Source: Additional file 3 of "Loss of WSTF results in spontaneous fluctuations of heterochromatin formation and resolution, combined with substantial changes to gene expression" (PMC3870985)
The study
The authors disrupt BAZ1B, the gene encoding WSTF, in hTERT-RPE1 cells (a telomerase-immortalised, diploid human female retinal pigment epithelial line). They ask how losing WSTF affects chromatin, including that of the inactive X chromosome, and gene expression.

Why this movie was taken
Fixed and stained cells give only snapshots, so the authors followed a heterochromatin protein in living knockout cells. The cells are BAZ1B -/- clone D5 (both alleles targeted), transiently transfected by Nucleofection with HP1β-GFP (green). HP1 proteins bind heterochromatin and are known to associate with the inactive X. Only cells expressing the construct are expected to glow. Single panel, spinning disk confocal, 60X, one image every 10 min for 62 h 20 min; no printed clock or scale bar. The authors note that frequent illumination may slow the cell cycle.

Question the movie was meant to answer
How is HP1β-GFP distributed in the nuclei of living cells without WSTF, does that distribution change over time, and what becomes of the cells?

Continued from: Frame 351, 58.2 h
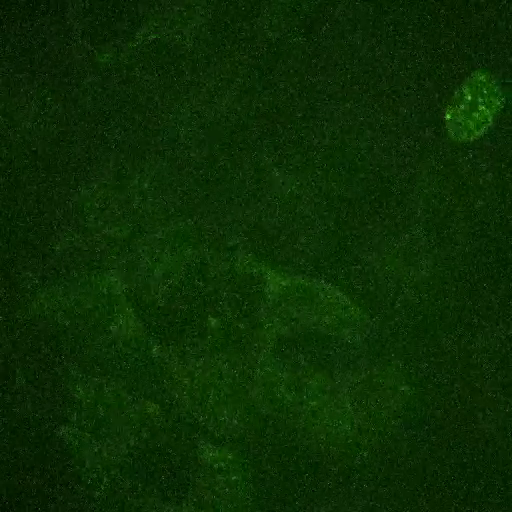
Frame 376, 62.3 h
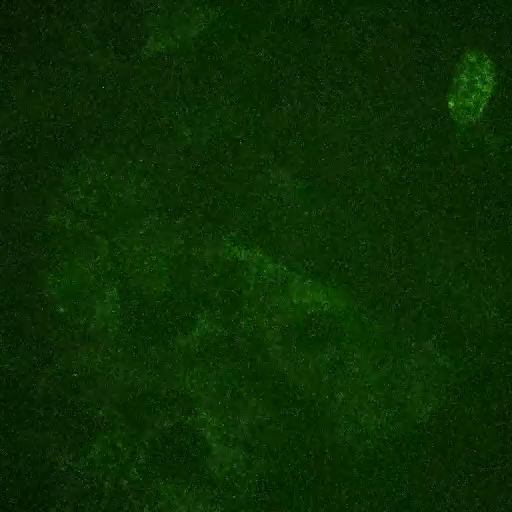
The punctate daughter migrates once more and then turns back, ending the movie as an intact interphase cell. Its nucleus advances by roughly 70% of its length until 60.2 h, with a shallow dent in one flank. It then retreats by more than half that distance in two steps, by about 61.0 h and again after 61.7 h, as its long axis swings and the nucleus narrows. Probably the cell repolarised and cytoskeletal load squeezed the nucleus, although a dim haze below its trailing end at 62.3 h suggests that part is tilted out of the optical section.

The dense HP1β focus keeps its side of the margin through both moves, turning with the long axis. It and the interior clusters are dimmer in absolute terms as reporter is lost or bleached, but their contrast within the nucleus is undiminished, so the heterochromatin pattern has not loosened.

Overall, this WSTF-null cell kept a peripheral HP1β-rich domain and many foci to the end, about 42 h after its birth, despite repeated nuclear strain and rotation. The domain's identity as the inactive X is untested, and without wild-type cells here, neither the pattern nor the long interphase can be attributed to WSTF loss.

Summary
HP1β binds H3K9-methylated chromatin and exchanges within seconds in other cells [PMC2701926], so lasting foci report stable densities of binding sites. At 0 h, the expressing WSTF-null nuclei are in interphase, with fine HP1β granules and some denser marginal patches. The upper cell then divides in view: its foci blur by 18.0–18.3 h, HP1β disperses through the cell from 18.6 to 19.6 h, and it returns on two separating chromosome plates at 19.8–20.1 h. One daughter is weakly granular at 23.4 h, then shows many bright clusters by 30.1 h. Its total reporter rises about sixfold by 35 h, so new synthesis probably explains much of the brightening, while cluster contrast rises about 1.5-fold. Migration probably bends its nucleus repeatedly, and it recovers its shape each time. Contrast dips from about 46 to 53 h and returns by the end, although total signal more than halves after 35 h. A marginal focus persists from about 24.5 h and turns with the nucleus. This daughter ends intact, without a second division or death. The sister leaves the field at about 30 h. The lower nucleus keeps its edge focus to about 40 h, then fades into the haze, so its fate is unknown.

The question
Without WSTF, HP1β-GFP is nuclear, in granules and denser foci, often at the margin. The distribution changes most at mitosis, when HP1β leaves chromatin and returns at the separated plates, as it also does in another knockout cell in a companion movie. After division, one daughter rebuilds a clustered pattern over about ten hours and then largely keeps it: later changes in contrast are modest and reversible, and nuclear spreading, focus drift or tilt could explain them. This cell survives to 62.3 h, and its mother completed mitosis, so WSTF is not essential for either. With one well-followed lineage, no wild-type control and no X marker, neither WSTF dependence nor the inactive X is resolved.

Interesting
1. The sisters start with similar HP1β signal, but one gains severalfold by 30 h while the other falls to less than half. This could mean unequal plasmid inheritance or expression, or unequal heterochromatin assembly. Confidence is moderate for the difference in signal, since the sister may have left focus, and low for the cause. Z-stacks of many sister pairs with stably integrated HP1β-GFP and a histone marker would test it.

2. The marginal focus acts as a fixed landmark: it turns nearly 80° with the nuclear axis between about 48 and 52 h, and lengthens into a bar around 33.1 and 38.9 h as the nucleus bends. Lamina-tethered chromatin may rotate and stretch with the envelope. Confidence is high for joint rotation and low for stretching, since a bar also appears under a smooth outline at 40.7 h. Three-dimensional imaging with lamin and X markers, with and without LINC disruption, would separate strain from tilt.

3. The daughter stays in interphase for about 42 h after its birth, whereas RPE1 cells usually cycle in about a day [PMC5077699]. A knockout cell in another companion movie, imaged at the same interval, also shows no division in 62 h while its blocks intensify. Altered chromatin, illumination or high reporter levels could slow the cycle. Confidence is high for the long interphase and low for the cause. A FUCCI reporter in knockout, rescued and wild-type cells, under varied illumination, would test it.

